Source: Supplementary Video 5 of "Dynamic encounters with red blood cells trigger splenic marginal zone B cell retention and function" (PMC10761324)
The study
The authors use intravital two-photon microscopy in living mice to watch MZ B cells and red blood cells (RBCs) in the spleen, and test what the adhesion receptor CD97 (gene Adgre5) does in MZ B cells.

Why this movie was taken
It is the normal-CD97 (Adgre5+/+) example, paired with a movie of CD97-deficient cells. Cd19−/− mice, which lack their own MZ B cells, were reconstituted with Adgre5+/+ GFP+ B cells (green; in this region likely a mixture of MZ B cells and plasma cells). A small fraction of RBCs carries the dye PKH26 (red), injected 3 h before imaging. Transferred naive B cells carry CellTrace Violet (CTV, blue). Texas Red dextran was injected to help filter out macrophages that had eaten labelled RBCs. Single panel, red pulp, 33-µm-thick z stack; printed clock in min:s, 0:00 to 18:03; methods give one stack every 20–35 s. Scale bar 50 µm.

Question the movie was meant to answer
How do the GFP+ B cells and the labelled RBCs behave in the red pulp, and where do they go?

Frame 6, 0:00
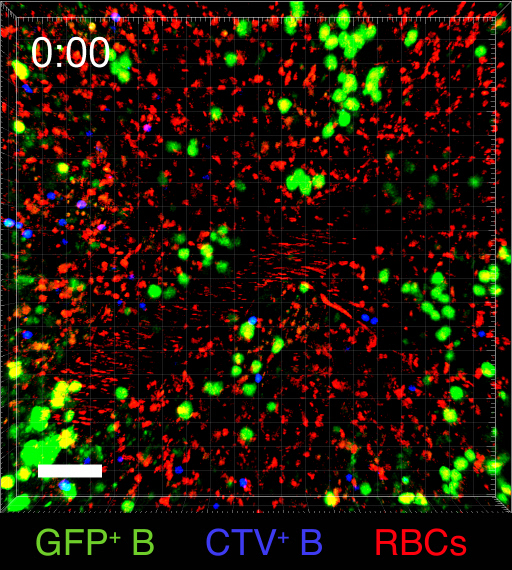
The splenic red pulp filters blood through an open circulation: arterial blood empties into reticular cords, and RBCs percolate past macrophages before re-entering venous sinuses and leaving the spleen. MZ B cells live where blood is released beside the white pulp and, from other work, shuttle between the marginal zone and follicles, so they must resist being carried off by flow (PMC5741619). CD97 binds CD55, which RBCs carry, and in splenic dendritic cells erythrocyte CD55 acts on CD97 under shear and guides their positioning (PMC13565010). The experiment asks whether CD97 does something similar for MZ B cells; here the receptor is intact.

At the start, GFP+ B cells are spread through the red pulp, singly and in loose clusters, with an especially bright group at one edge that may include plasma cells. Labelled RBCs lie among them as discrete, irregular bodies, probably moving slowly through the cords. Along a sparsely populated diagonal swath, from the bright edge group through the centre, they instead appear as fine parallel dashes, as expected when fast cells cross the scanning laser. The dashes are densest in two patches but also lie faintly between them, so the swath is probably one large venous sinus. Few GFP+ cells occupy it. CTV+ naive B cells are sparse. Mixed GFP–PKH26 signal could mean B cell–RBC contact, overlap in depth, channel crossover or macrophage uptake; one frame cannot separate these or show which B cells are moving.

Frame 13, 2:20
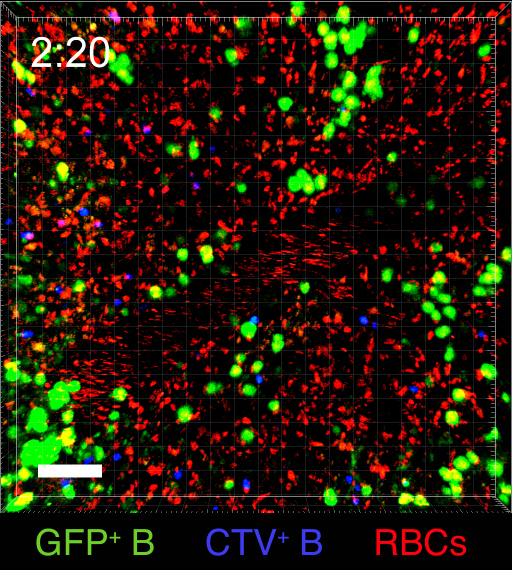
Most GFP+ B cells hold their ground while blood keeps moving past them. The bright edge group, the large upper clusters and most scattered cells keep nearly the same positions for more than two minutes, changing outline only slightly. Many CTV+ cells also stay put. Meanwhile, the RBC dashes in the sinus persist but their pattern is renewed at every stack, supporting continuous rapid flow. A narrower channel running off beside the sinus carries long RBC streaks in nearly every stack too, so it is also perfused; because only a small fraction of RBCs is labelled, an empty stack does not mean that flow stopped.

Some GFP+ cells are less settled. Beside the central part of the sinus, several members of a loose group dim in place from about 1:00. One is essentially gone by 2:00, while others stay visible as faint bodies at the same spots. They fade over about a minute without moving sideways, so a change in depth is at least as plausible as detachment into the flow. Another GFP+ cell, in the cords between this group and the crowded edge, is bright at 1:40 only; one stack cannot say whether it passed through or briefly entered the imaged depth.

Stationary cells could be anchored MZ B cells or resident plasma cells, so their stability alone does not reveal CD97's role.

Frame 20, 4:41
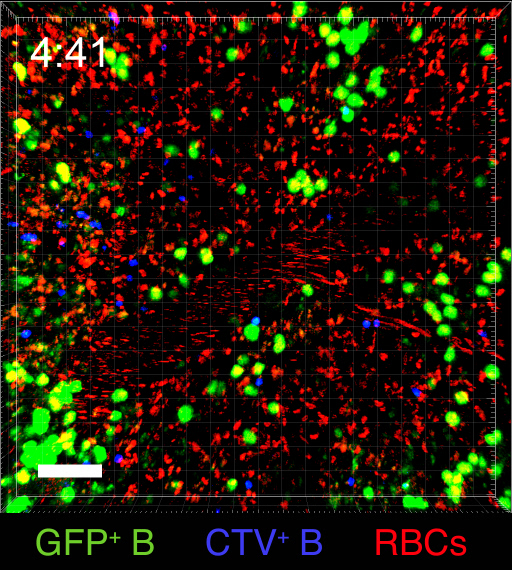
Blood flow and B cell residence remain uncoupled: most GFP+ B cells hold position while RBCs keep streaming past. The sinus still carries RBC dashes, and the narrower channel beside it carries RBC streaks in every stack from 2:40, with long ones at 4:41 reaching toward the GFP+ group at its far side. Flow there looks sustained, with the number of labelled RBCs caught varying by chance. Neither this group nor the CTV+ pair beside the channel is swept off.

The GFP+ cell seen at 1:40 in the cords near the crowded edge returns at the same spot at 3:00–3:20, then dims again. Reappearing in place suits one cell near the limit of the imaged depth better than cells in transit.

PKH26-channel signal over some anchored GFP+ cells switches on and off. One cell near the central sinus loses it at 3:41 and regains it by 4:01. When present it fills most of the cell rather than marking one RBC-sized patch, so crossover from GFP or the macrophage-filtering step explains it at least as well as passing RBCs.

Among the CTV+ cells, one apparently creeps about 13 µm, far slower than blood, probably crawling. A GFP+ cell at the lower margin disappears, but departure and movement out of the imaged volume look alike.

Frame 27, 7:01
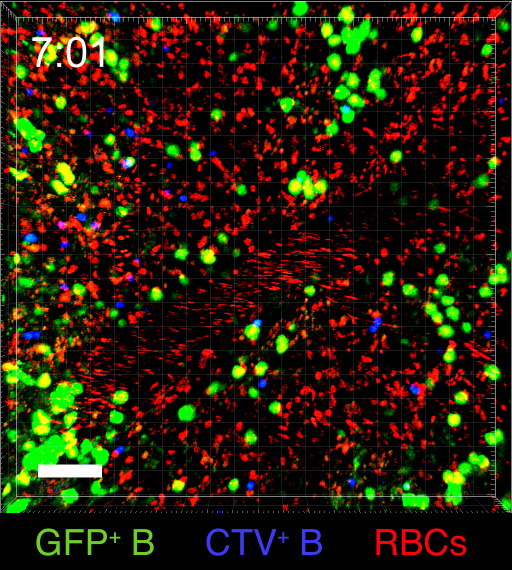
Fast flow can carry a GFP+ cell away: at 5:41 a thin GFP+ streak about 20 µm long lies at the edge of the sinus, parallel to the RBC dashes, and is absent 20 seconds before and after. It carries no PKH26 signal, so it is probably a GFP+ B cell swept through during the scan; where it came from is not seen. Against this, most GFP+ B cells stay lodged. The large clusters and most scattered cells keep their places while dashes persist in the sinus and streaks continue in the narrow channel, only faint at 7:01. The CTV+ pair beside that channel rearranges by a few micrometres without being swept off.

Near the crowded edge, more GFP+ cells become visible from 5:41. They brighten in place over a minute or more, so they probably rise into the imaged depth rather than lodge from the blood. A CTV+ cell overlaps one of them from 6:41: a possible brief B cell–B cell encounter, or overlap in depth.

PKH26-channel signal still toggles on anchored cells. A GFP+ pair there carries it until 5:21, its larger member loses most of it by 5:41, and it is back at 7:01, while a cell near the sinus loses it around 6:21. It fills most of each cell, so these switches do not establish RBC contact or CD97–CD55 binding.

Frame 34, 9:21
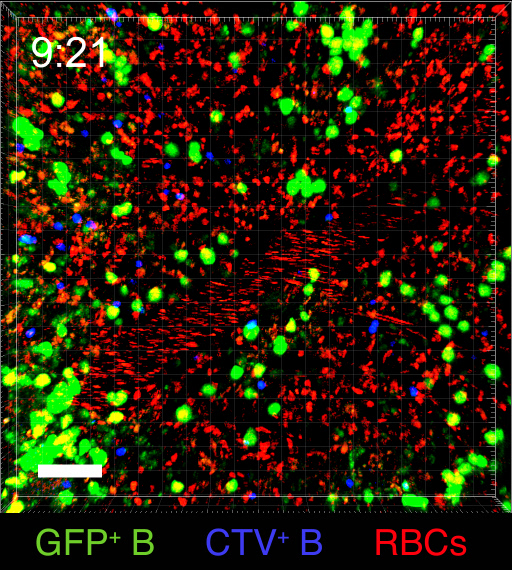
Most GFP+ B cells remain lodged beside moving blood, and the apparent changes in occupancy look largely like tissue shifting in depth. At 7:41–8:01 GFP+ cells dim together over much of the crowded edge half and several almost vanish; by 8:21 they are back in the same places, some brighter than before. Cells that detach or lodge independently would not do this in step. The loose upper group behaves similarly: some members fade at 8:01, return in place at 8:21 and are faint again from 8:41, so they cannot be counted as lost.

A row of GFP+ cells becomes clear beside the central part of the sinus from about 8:41. Several of its members have held their places since the start, and the new ones were faint earlier and brighten without moving. The row is therefore more likely coming into view than assembling.

RBC dashes now run along nearly the whole sinus, supporting a single large channel rather than two. The narrow channel streaks throughout, and its CTV+ neighbours stay put.

All cells of the stationary central cluster can gain and lose PKH26-channel signal together within 20–40 seconds, each filling much of its outline. That suits channel crossover or macrophage-signal filtering better than single RBCs touching each cell.

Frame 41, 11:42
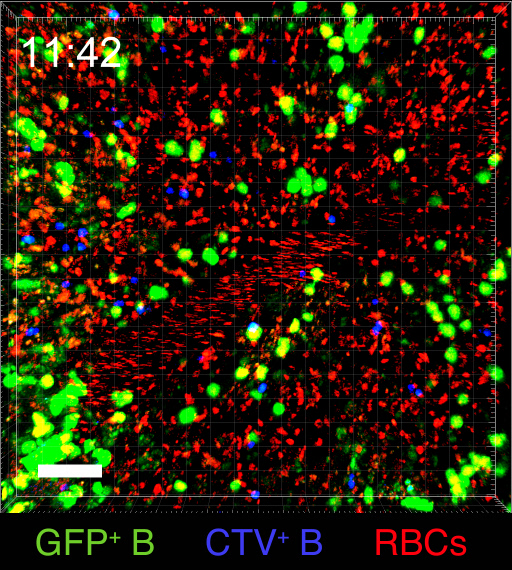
GFP+ B cells in the row beside the central sinus keep their places and spacing for the whole interval while RBC dashes are renewed next to them. That favours stable lodging over brief passage, though the frames cannot say whether adhesion, confinement in the cords or a vessel wall resists the flow. In other work, red pulp VCAM-1 restrains MZ B cells through VLA-4 (PMC5741619), so integrins are a candidate besides CD97. The narrow channel keeps carrying streaks of varying length, and its CTV+ neighbours stay. Another CTV+ cell becomes distinct at the sinus margin by about 10:42 and lingers, so residence is not unique to GFP+ cells.

Apparent losses remain doubtful. Members of the upper group that had faded by 9:21 are bright again at the same spots at 10:01, then dim once more. In the crowded edge area, a settled GFP+ cell is still present at 11:22 and shrinks to a small remnant at 11:42, when GFP+ cells dim together over much of the field; this again points to a shift in depth rather than detachment.

The central cluster gains PKH26-channel signal around 10:01 and an edge cluster at 10:22–11:02. The staggered timing argues against one field-wide artefact but leaves local channel crossover or filtering as likely as RBC passage.

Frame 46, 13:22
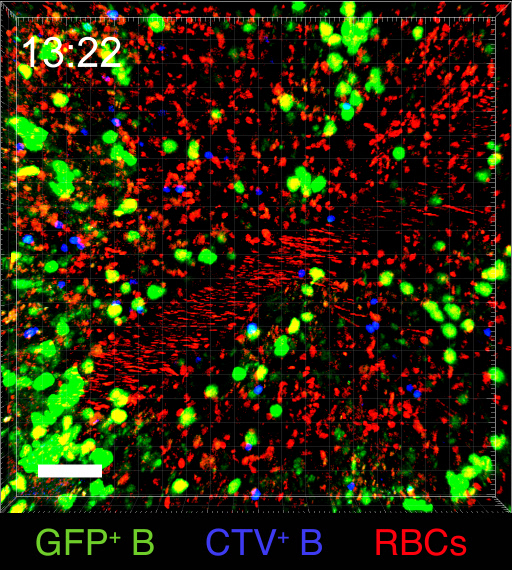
The GFP+ B cells beside the central sinus stay lodged through another interval, keeping their arrangement while RBC dashes are renewed next to them. The dashes now fill most of the sinus, and long RBC streaks show beyond its central part at 12:22 and 13:22. The narrow channel carries streaks in every stack. Its CTV+ neighbours are not swept off.

More GFP+ cells are visible between the sinus and the crowded edge, but this rise is slow and widely shared. New bodies brighten at fixed positions over minutes, RBC and macrophage-like signal has risen in the same region, and GFP+ cells dim together at 13:02 and recover by 13:22. Tissue creeping upward into the imaged volume explains all of this; immigration of B cells would not be expected to lift the other signals too. Some crawling into view cannot be excluded, since movement in depth leaves no track.

PKH26-channel signal is brief and differs between cells. One stationary GFP+ cell at the sinus margin carries it at 12:02–12:22, while a neighbour about 50 µm away carries it at 12:22–12:42; both then lose it. That argues against stable engulfment, but the signal fills most of the cell rather than an RBC-sized spot, so it is not good evidence for RBC encounters either.

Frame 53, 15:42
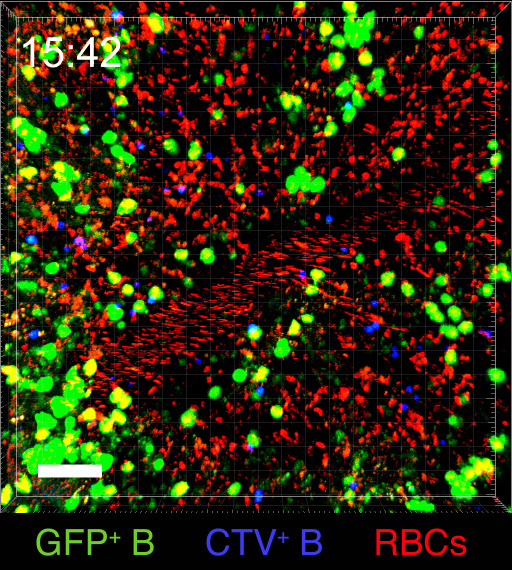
GFP+ B cells mostly stay lodged, so retention beside flowing blood remains the main behaviour. The large clusters and the row beside the central sinus keep their places, now for about seven minutes since the row became clear, while RBC dashes are renewed and the narrow channel keeps carrying streaks, especially long at 13:42.

More GFP+ cells still come into view near the crowded edge and in the cords above the sinus. They strengthen over one to several minutes without sideways movement, as expected for cells rising in depth; a cell arriving in the blood should appear at full strength within one stack. One GFP+ cell above the sinus is clear until 14:02, faint at 14:22–14:42, visible again at 15:02–15:22 and faint at 15:42, always at the same spot. It looks like a settled cell near the limit of the volume, not a series of visitors, so this interval gives no clear case of turnover.

A CTV+ pair in the cords also holds throughout, so staying here is not exclusive to GFP+ cells. PKH26-channel signal still flickers on stationary GFP+ cells, in some cases at 15:22 only. Because it fills most of the cell each time, contact with passing RBCs cannot be inferred from it.

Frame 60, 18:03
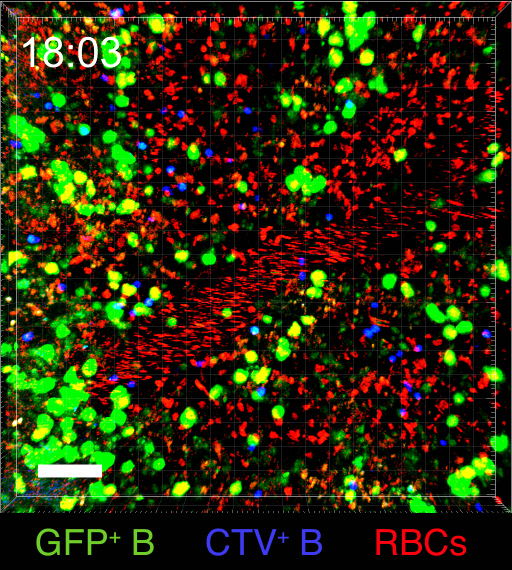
GFP+ B cells end the movie as a mostly anchored population, while RBCs pass rapidly through the sinus, whose dashes now form one almost continuous band. The row beside it has been clear and in place for over nine minutes, and the narrow channel carries streaks through most of the interval, longest at 17:43.

One probable loss occurs in that row. A GFP+ cell overlapping a CTV+ cell, settled since the start, weakens from 16:22, partly recovers at 17:03 and is almost gone by 17:23, while its CTV+ neighbour stays. A purely sideways shift is excluded, but the fading and partial recovery fit a cell slipping out of the imaged depth as well as one crawling away or detaching. Another GFP+ cell nearby is visible at 16:42, faint at 17:23 and strong at 17:43. A small one within the sinus outline is seen at 16:42 and again at the same point at 17:43 and 18:03, so it is probably on the wall or at another depth rather than carried by flow.

Nearby stationary cells gain and lose PKH26-channel signal out of step, again across most of the cell, which does not separate RBC contact from channel crossover or filtering. No directed B cell route emerges, and CD97's contribution needs the paired deficient movie.

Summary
Red pulp blood percolates through reticular cords and drains through venous sinuses, so B cells there must hold on or be carried away. From 0:00 to 18:03 most GFP+ B cells hold: the large clusters and the central group keep their places, typically within a few micrometres, while RBCs pass. RBCs appear as discrete bodies in the cords and as scan-distorted dashes in fast channels. The dashes mark one large diagonal sinus, patchy at 0:00 and almost continuous by 18:03. A narrower channel carries streaks in nearly every stack.

One GFP+ streak in the sinus at 5:41, present in a single stack, is probably a B cell carried by flow. Most other apparent turnover is weaker than it looks. GFP+ coverage of the field nearly doubles, but new cells brighten in place over minutes, RBC and CTV signals rise too, and GFP+ cells dim together at 8:01, 11:42 and 13:02. Tissue moving in depth explains this best. The row beside the sinus, clear from about 8:41, includes cells present since 0:00. PKH26-channel signal flickers over most of the outline of stationary GFP+ cells, so it is poor evidence for RBC contact.

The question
The movie answers this partly. Most GFP+ B cells stay put for minutes: the central cluster recurs at 0:00, 4:41, 9:21, 13:22 and 18:03, and the row beside the sinus from 9:21 to 18:03. RBCs move through rapidly in the sinus (all five frames) and probably more slowly in the cords. One GFP+ cell probably travels with them at 5:41.

Destinations are not resolved. Drainage through the sinus is inferred from anatomy; dash orientation does not establish flow direction. GFP+ cells that fade could have detached, crawled or shifted depth. MZ B cells cannot be separated from plasma cells, and CD97's role requires comparison with the deficient movie.

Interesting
1. The GFP+ streak at 5:41 is thin, about 20 µm long, parallel to the RBC dashes and free of PKH26 signal. It suggests that some GFP+ cells enter fast flow even with CD97 intact. The streak is certain, its identity as a whole B cell is probable, and one event gives no rate. Fast line scans across the sinus, with an MZ B cell marker, would count such cells in both genotypes.

2. GFP+ cells become denser around the bright edge group, clearly so by 13:22 and 18:03, and the sinus fills with dashes meanwhile. This could be B cell capture or changing perfusion, but slow movement of tissue into the volume fits better: signals rise together, and the deficient movie brightens slowly too. The increase is clear, its cause less so. A fixed stromal label and a vessel-wall label would separate these.

3. Some GFP+ and CTV+ cells remain neighbours: one overlapping pair in the upper clusters recurs from 4:41 to 18:03. They might share an adhesive niche or touch directly. Persistence is moderately certain; contact is not, given overlap in depth. Higher axial resolution, randomised-position controls and integrin blockade would help.

